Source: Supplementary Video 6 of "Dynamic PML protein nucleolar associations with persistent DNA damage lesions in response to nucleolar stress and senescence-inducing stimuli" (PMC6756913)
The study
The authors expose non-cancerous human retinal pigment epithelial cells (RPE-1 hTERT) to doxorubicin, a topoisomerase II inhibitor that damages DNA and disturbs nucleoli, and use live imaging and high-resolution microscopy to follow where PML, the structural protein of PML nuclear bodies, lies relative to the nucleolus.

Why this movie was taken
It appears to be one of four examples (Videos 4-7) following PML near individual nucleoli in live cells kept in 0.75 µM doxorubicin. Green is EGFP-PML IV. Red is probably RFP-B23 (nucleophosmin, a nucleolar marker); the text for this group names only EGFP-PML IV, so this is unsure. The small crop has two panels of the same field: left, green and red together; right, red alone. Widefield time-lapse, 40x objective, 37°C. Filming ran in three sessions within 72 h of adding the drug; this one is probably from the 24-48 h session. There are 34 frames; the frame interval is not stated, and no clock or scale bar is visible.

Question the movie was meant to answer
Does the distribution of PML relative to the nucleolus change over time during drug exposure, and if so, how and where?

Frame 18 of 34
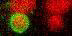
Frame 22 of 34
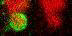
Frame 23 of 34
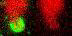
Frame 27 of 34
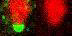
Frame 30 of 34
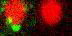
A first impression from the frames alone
A nearly closed PML shell reopens into a cup and then a cap, the reverse of the expected maturation. Frames: EGFP-PML IV forms a nearly closed ring through frame 20, a C in frame 22, a cup open to the nucleolus in frame 23 and a flat-faced half-dome in frame 27. Over the same frames the marker-rich core disappears as a separate object. Known: earlier work on these cells describes bowls and funnels that can go on to become closed PML bodies holding nucleolar material. Inference: closure may be reversible while a neck to the nucleolus remains, so sequestered material could be returned instead of being committed to a separate body. That would make the neck a decision point. Rotation or focus change could mimic part of the opening, but steady change across frames 21-27 makes rotation alone less likely.

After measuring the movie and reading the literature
PML-wrapped nucleolar body opens and rejoins its nucleolus
In one cell, a ball of nucleolar material wrapped in PML protein opened towards the neighbouring nucleolus and merged with it in the image while the PML shrank to small dots, an event the source paper already shows, names and counts as "fusion with nucleolus" after the drug was washed out.

The first reader's event is real, but it is one event in one movie and the source paper already reports it. Three things the stronger claim needs could not be tested: volume imaging, a B23 mass balance, and a pixel-level match to the printed figure.

After doxorubicin is removed, PML can enclose a piece of nucleolus as a small body beside it, a PML-NDS. Here such a body keeps a rim without a fixed gap through frame 20 (weakest/strongest sector 0.67-0.83). A gap then opens on the upper-left, parent-facing side (0.46, 0.38, 0.51 in frames 21-23). PML area falls from 314 to 81 px by frame 27; its signal first concentrates, then is lost. The separate B23 lobe disappears: at 50% and 60% thresholds no waist remains in 12 of 12 frames from 23 on, and at 40% only two 1-px dips. The same rim metric detects the opposite process, closure, in Video 5. Rotation would not shrink the PML fourfold.

Some measurements limit this. The waist was equally narrow at frames 3 and 15, so there was no steady pinching, and the lobes were never resolved as separate B23 objects. The rim ratio rises again after frame 23 because a compact cap has no ring to measure. Green and red clip late. None of the five other movies opened shows reopening, and none was a proper test.

Figure 5D, "Fusion with nucleolus", is by eye the same sequence in the same crop, starting 2.8 h after washout and lasting 2.9 h. The text describes fusion with reduction of PML to a residual nuclear body in 6% of 35 and 21% of 28 structures, and Supplementary Figure 7B plots eight such cases. So this is probably a washout movie whose supplementary number does not match: Video 5 resembles Figure 5A, and files 14-15 are 3D rotations.

Return of the contents to the nucleolus is the authors' reading and plausible, but inferred. The reader's neck as decision point is not shown. Apparent B23 continuity could be blur between touching bodies, and it coexists with 20 frames of closed shell. Figure 5E also counts against a neck being required: a shell there opens into a cap with no parent nucleolus visible in the crop.

The nearest other paper, PMC11466457, describes these structures and their rDNA; the passages read contain no neck analysis. What is left as new is the measured direction of the gap in a single event. The finding is correctly seen and already in print.

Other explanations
Probabilities, with the main explanation, sum to 100%.
1) Rotation of a shell that always had an opening: 3%. For: single plane. Against: PML area falls fourfold, integrated green halves and the B23 dip vanishes.
2) Lobe detached or left focus: 2%. Against: the PML cap brightens and stays on the tip of the B23 taper through frame 27.
3) Stripping of PML with B23 persisting (Figure 5E fate): 2%. For: the PML sequence is alike, ring to cap to dot. Against: here no separate B23 body remains.
4) Circle-to-fork reversion in the presence of drug (Figure 4C): 1%. Against: the matching figure is a washout sequence, and the body is smaller than the nucleolus.
Add-on idea, not exclusive with the main explanation: the neck decides the fate. Not shown. B23 is continuous between lobes from frame 1, but blur between touching bodies would look the same, and the shell stays closed for 20 frames with that apparent continuity. Figure 5E counts against a neck being needed for opening: a PML shell there opens into a cap with no parent nucleolus visible in the crop.

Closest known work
PMC6756913 (opened: text passages, Figures 1, 3, 4, 5, Supplementary Figures 6 and 7): same event, apparently the same cell, named, counted and timed. What it lacks is only a measurement of the rim gap and its direction. PMC11466457 (opened, passages around search words only): same group; bowl/funnel/balloon/PML-NDS stages, with rDNA inside or on the rim of PML-NDS; no re-fusion or neck analysis in the passages read. Left as new: the measured gap direction in one event.

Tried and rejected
Splices and repeats: no duplicated frames, mean frame differences 14-19. Display: green clips from frame 22, red mainly in frames 27-33; shape changes do not depend on it. My first waist reading (sampled rows, "narrows to 9 px at frame 20, then widens") was too tidy: the full-row, three-threshold test shows an equally narrow waist at frames 3 and 15; what survives is loss of the separate lobe from frame 23. B23 at the green centroid falls from 164 (frame 20) to 46 (frame 27), but the centroid moves onto the cap, so it is not used as evidence of emptying. B23 mass balance: not possible in this crop. Rim values after frame 29 not used (mask joins a second PML body). Five literature searches found no separate report.

